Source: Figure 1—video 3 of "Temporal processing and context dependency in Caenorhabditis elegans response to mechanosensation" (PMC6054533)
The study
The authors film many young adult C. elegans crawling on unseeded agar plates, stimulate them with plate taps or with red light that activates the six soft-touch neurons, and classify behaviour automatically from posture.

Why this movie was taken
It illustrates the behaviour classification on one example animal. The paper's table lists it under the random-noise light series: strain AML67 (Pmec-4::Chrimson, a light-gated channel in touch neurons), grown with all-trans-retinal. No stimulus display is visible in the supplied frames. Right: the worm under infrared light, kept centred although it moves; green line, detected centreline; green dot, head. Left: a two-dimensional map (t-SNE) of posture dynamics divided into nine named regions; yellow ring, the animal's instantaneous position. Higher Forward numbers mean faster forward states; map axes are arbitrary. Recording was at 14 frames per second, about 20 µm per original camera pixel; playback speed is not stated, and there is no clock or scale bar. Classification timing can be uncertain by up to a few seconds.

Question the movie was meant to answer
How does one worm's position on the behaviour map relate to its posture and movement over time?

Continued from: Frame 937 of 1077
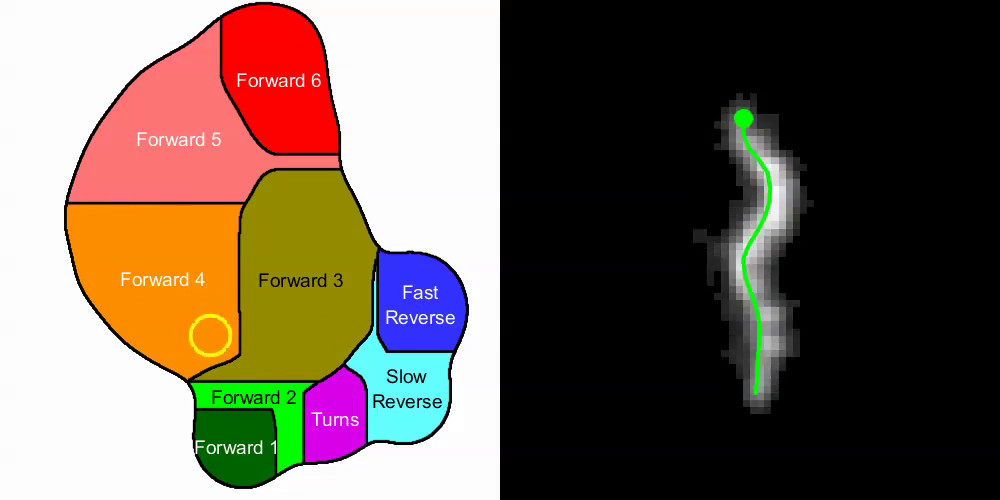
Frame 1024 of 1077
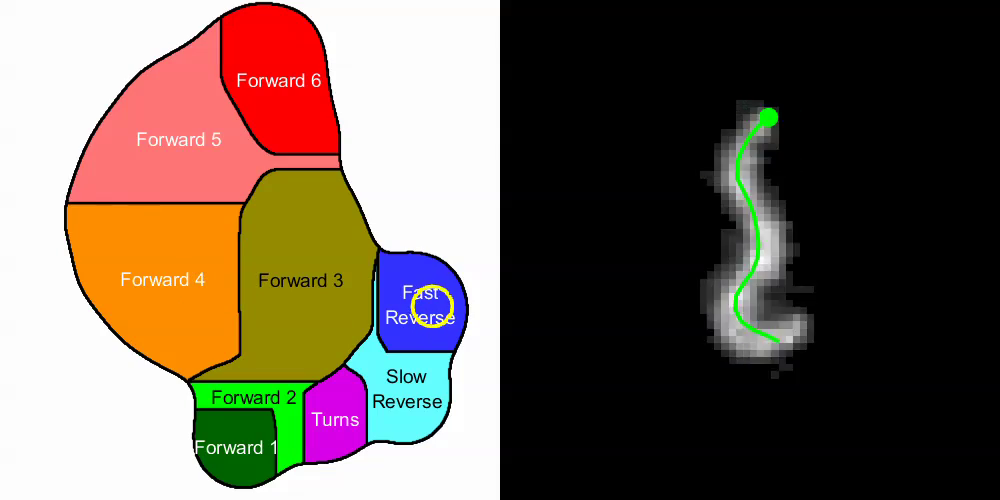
The worm briefly strengthens its forward crawl, then switches into another vigorous reversal. Its bends still travel tailward to frame 966, with one moving from about a quarter to nearly half of body length and a new head bend following, so the slowing at frame 937 was not the start of a stop. It leaves Forward 4 between frames 966 and 981 and is then in Fast Reverse. At frame 981 its bends have net moved slightly tailward, so the label probably coincides with the switch or leads it slightly.

From frame 981 all bends run headward, about 20% of body length every 15 frames, matching the previous strong reversal. New bends arise at the tail, and by frame 1024 the tail hooks sharply, suggesting rear-led A-type motor neuron activity under strong AVA drive as AVB falls. Touch-neuron light or spontaneous switching could explain the onset; no turn has followed yet.

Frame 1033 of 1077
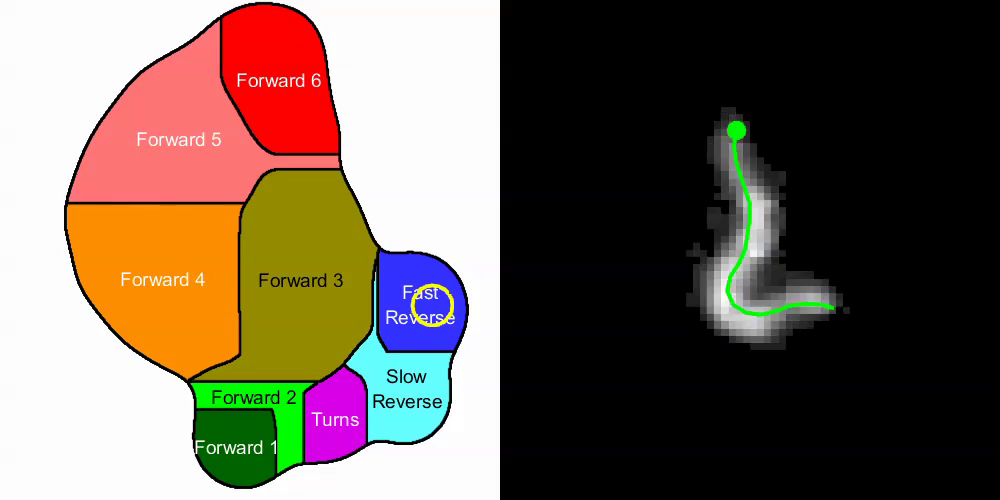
The worm keeps reversing, and its tail begins the next half-cycle. The anterior bend runs off the head by about frame 1031, leaving the front nearly straight, while the opposite bend behind it moves from just past midbody to just under 40% of body length. The sharp tail hook opens as its bend moves forward into the rear trunk, near 60–65% of body length; the tail extends behind it and curls slightly the other way by frame 1033. The traced centreline stops short of the tail at frame 1024, so exact speed is uncertain.

Sustained AVA drive probably keeps posterior A-type motor neurons alternating, with GABAergic neurons relaxing the muscle opposite each contraction. The roughly right-angle rear bend steers the backing tail onto a new path but belongs to the headward wave; it is not yet an omega-like turn. The animal stays at nearly the same Fast Reverse position, another case of an ongoing rhythm mapping to one place as posture changes.

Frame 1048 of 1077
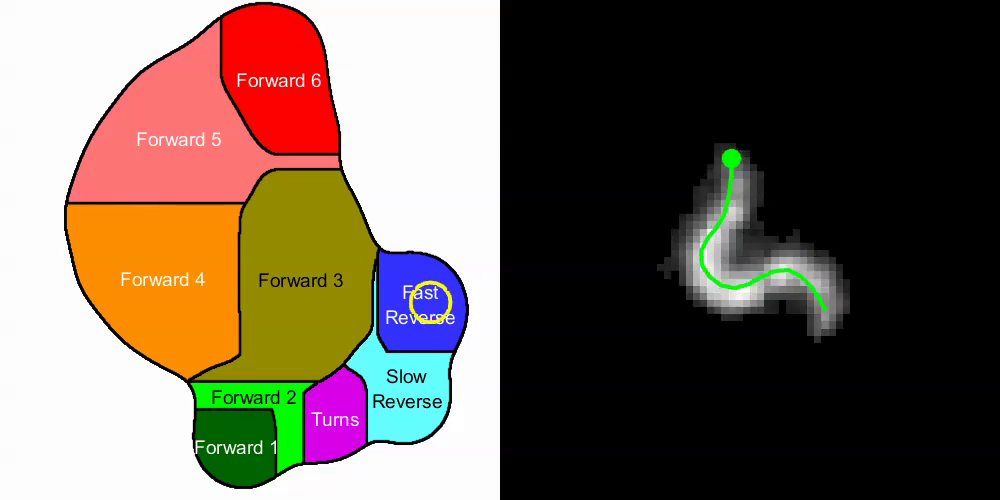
The worm sustains its reversal and builds the next half-cycle at its tail, so its backing rhythm has not faltered. The deep rear bend moves from about 60–65% of body length to just ahead of midbody. The bend in front of it slides from just under 40% into the head region and flattens, leaving little curvature near the head. The slight tail curl noted at frame 1033 becomes a clear opposite bend by frame 1045 and reaches the rear quarter by frame 1048. It follows the tail hook of frame 1024 by about 20–25 frames, close to the half-cycle of the earlier strong reversal.

A-type motor neurons are probably still cycling from the rear under sustained AVA drive, with each contraction paired with GABAergic relaxation opposite. The trunk bend stays deep but keeps travelling, and the head does not curve round to meet it, so no omega-like turn has started. The animal remains at nearly the same Fast Reverse position.

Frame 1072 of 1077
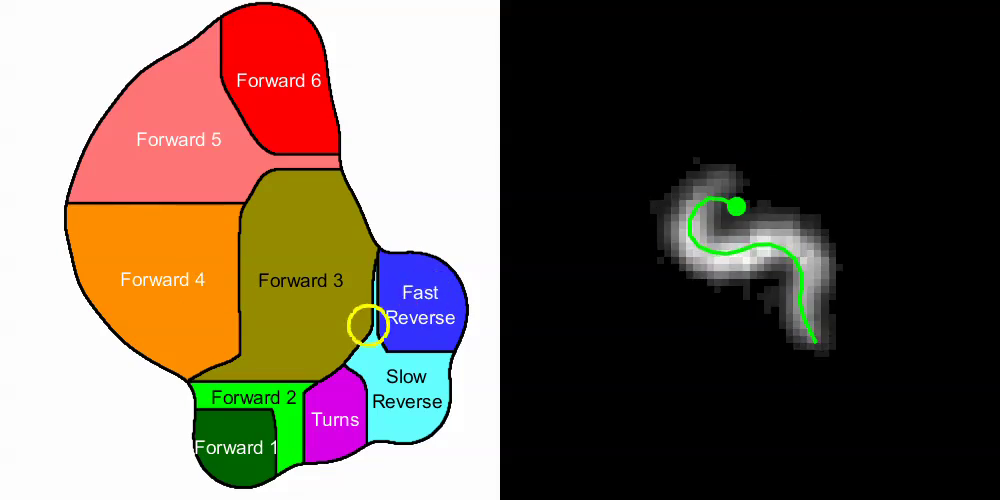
The worm brings its reversal nearly to a stop and begins to hold a deep bend in its front half, probably the start of another turn. Backing continues to about frame 1060: the deep trunk bend moves from nearly midbody to about 35% of body length, the opposite bend behind it from about 80% to 70%, and the tail straightens. Both then slow to about a third of their earlier speed, creeping headward by only about 5% of body length by frame 1071, while the tail makes only a faint new curve, so the rear rhythm is fading.

AVA drive onto A-type motor neurons is probably falling. The front stays curved into a hook instead of letting the bend run off the head, as before the earlier omega-like turn, perhaps through SMD and RIV. The traced head swings sharply inward at frame 1072, but it departs from the visible body, so the curl may be exaggerated.

The animal leaves Fast Reverse only at frame 1072, for the Forward 3/Slow Reverse border, lagging the slowdown. It has not entered Turns, and forward crawling is not yet shown.

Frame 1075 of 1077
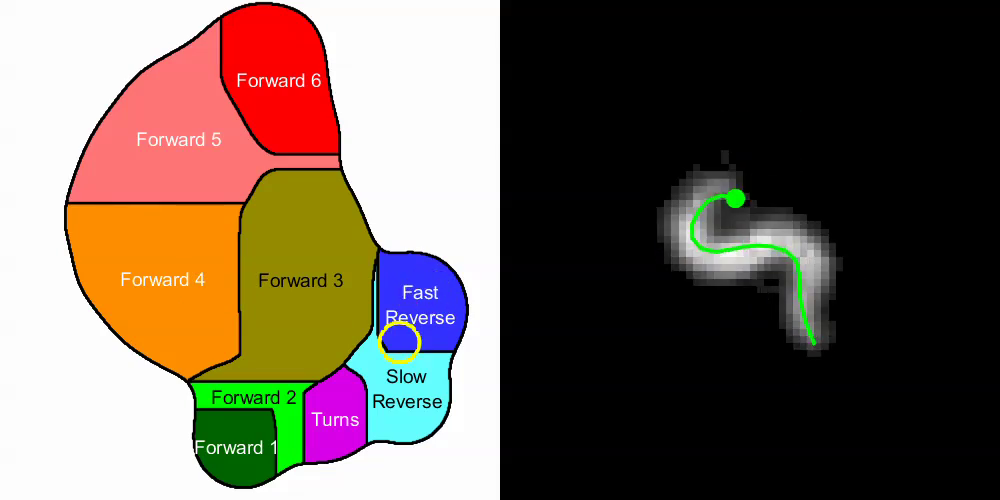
The worm holds its posture at the end of its reversal, so the slowdown has become nearly a pause. Over these three frames, the hook in the front half and the opposite bend at about two-thirds of body length stay nearly in place, and no strong new bend forms at the tail. The drive from AVA to A-type motor neurons is probably still low, with AVB not yet visibly driving a forward wave. The front hook could be the start of a turn, but the head has not closed onto the trunk and the animal has not entered Turns.

The animal is back in Fast Reverse, just above the Slow Reverse border, so its exit at frame 1072 was brief and did not mark a settled change of state. The traced head now follows the visible body somewhat better, so the sharp inward swing was probably partly a tracing error, which may have contributed to the map excursion. With almost no posture change, this return is not evidence of renewed fast backing.

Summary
The worm crawls by alternating dorsal and ventral muscle contraction. From other work, AVB and B-type motor neurons promote head-to-tail waves for forward movement, and AVA and A-type neurons promote tail-to-head waves for backing. Neural activity is not visible here. Times are frame numbers; the movie holds 14 distinct recorded images per 30 frames, so 30 frames is about 1 s if no recorded image was skipped.

The worm crawled forward steadily to about frame 250, completing a cycle in roughly 70 frames (about 2.3 s). Two short reversals followed (about 259–273 and 380–406), separated by a slow tailward creep and a near-pause. A forward restart (from about 417) then became slow and hesitant, nearly stopped near 621, and advanced briefly again to about 640. A vigorous reversal ran from about 655 to 737 and ended in an omega-like turn (about 741–782). The worm crawled out on a new heading, regaining its rhythm by 792–832, then slowed around 937. Another strong reversal began near 981, slowed sharply near 1060, and left the front held in a hook at 1075. The touch neurons may have triggered some reversals, but without stimulus timing, spontaneous switching remains possible.

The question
The movie answers this partly. Map position follows how posture changes more than its instantaneous shape: bends travel tailward in Forward 4 (nearly all of 1–229) and headward through most of Fast Reverse (653–737, 975–1071), where the ring barely moves as the body cycles. The slowest waves fall mostly in Forward 2–3 (453–553), and the deep bend falls in Turns (747–773).

Boundaries are less reliable. Fast Reverse was assigned from 353 although bends did not run headward until about 380, Slow Reverse covered a brief but quick reversal (253–283), Forward 5–6 appeared around 623–651 without an unusually fast wave, Forward 3 appeared in a deep bend (775–781), and Fast Reverse during the final stall (1075), where tracing errors may contribute. Forward 5 was entered only briefly (199, 217, 225–227, 629–651), and Forward 1 and 6 for single moments. Crawling distance is hidden. One animal cannot validate the map.

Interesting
1. Restarts differed: head half-cycles took about 45–65 frames after the short reversals, but 23–32 after the omega-like turn, lengthening to 40 or more by about 937. Stronger reversals may leave more forward drive or arousal that then fades. Confidence is low, with one example each. Test by comparing many restarts, grouped by reversal strength and stimulus timing, while imaging AVB calcium.

2. Strong reversals renewed bends at the tail every 21–28 frames and moved them at about 40% of body length per 30 frames, against half-cycles of about 35 frames and 21–26% in the early forward run. Backing therefore had its own faster rhythm, which fits separate forward and backward oscillators, with A-type neurons as local oscillators (PMC5780044). I am confident of the tail-led, faster wave, but less so of its source. Test by imaging or locally silencing posterior A-type neurons.

3. The turn combined a reversal bend that stopped in the front half with a new, deeper head bend on the same side (736–759); a similar hook appeared at 1060–1075 without entering Turns. In touch escape, longer reversals more often end in omega turns, begun by a steep head bend (PMC3614513), and here only the first strong reversal shows its ending. Stopping the wave may help convert backing into turning. Confidence is moderate for the first, low for the second. Test by silencing SMD or RIV, using tyramine-deficient *tdc-1* mutants, and tracking bend side in longer recordings.

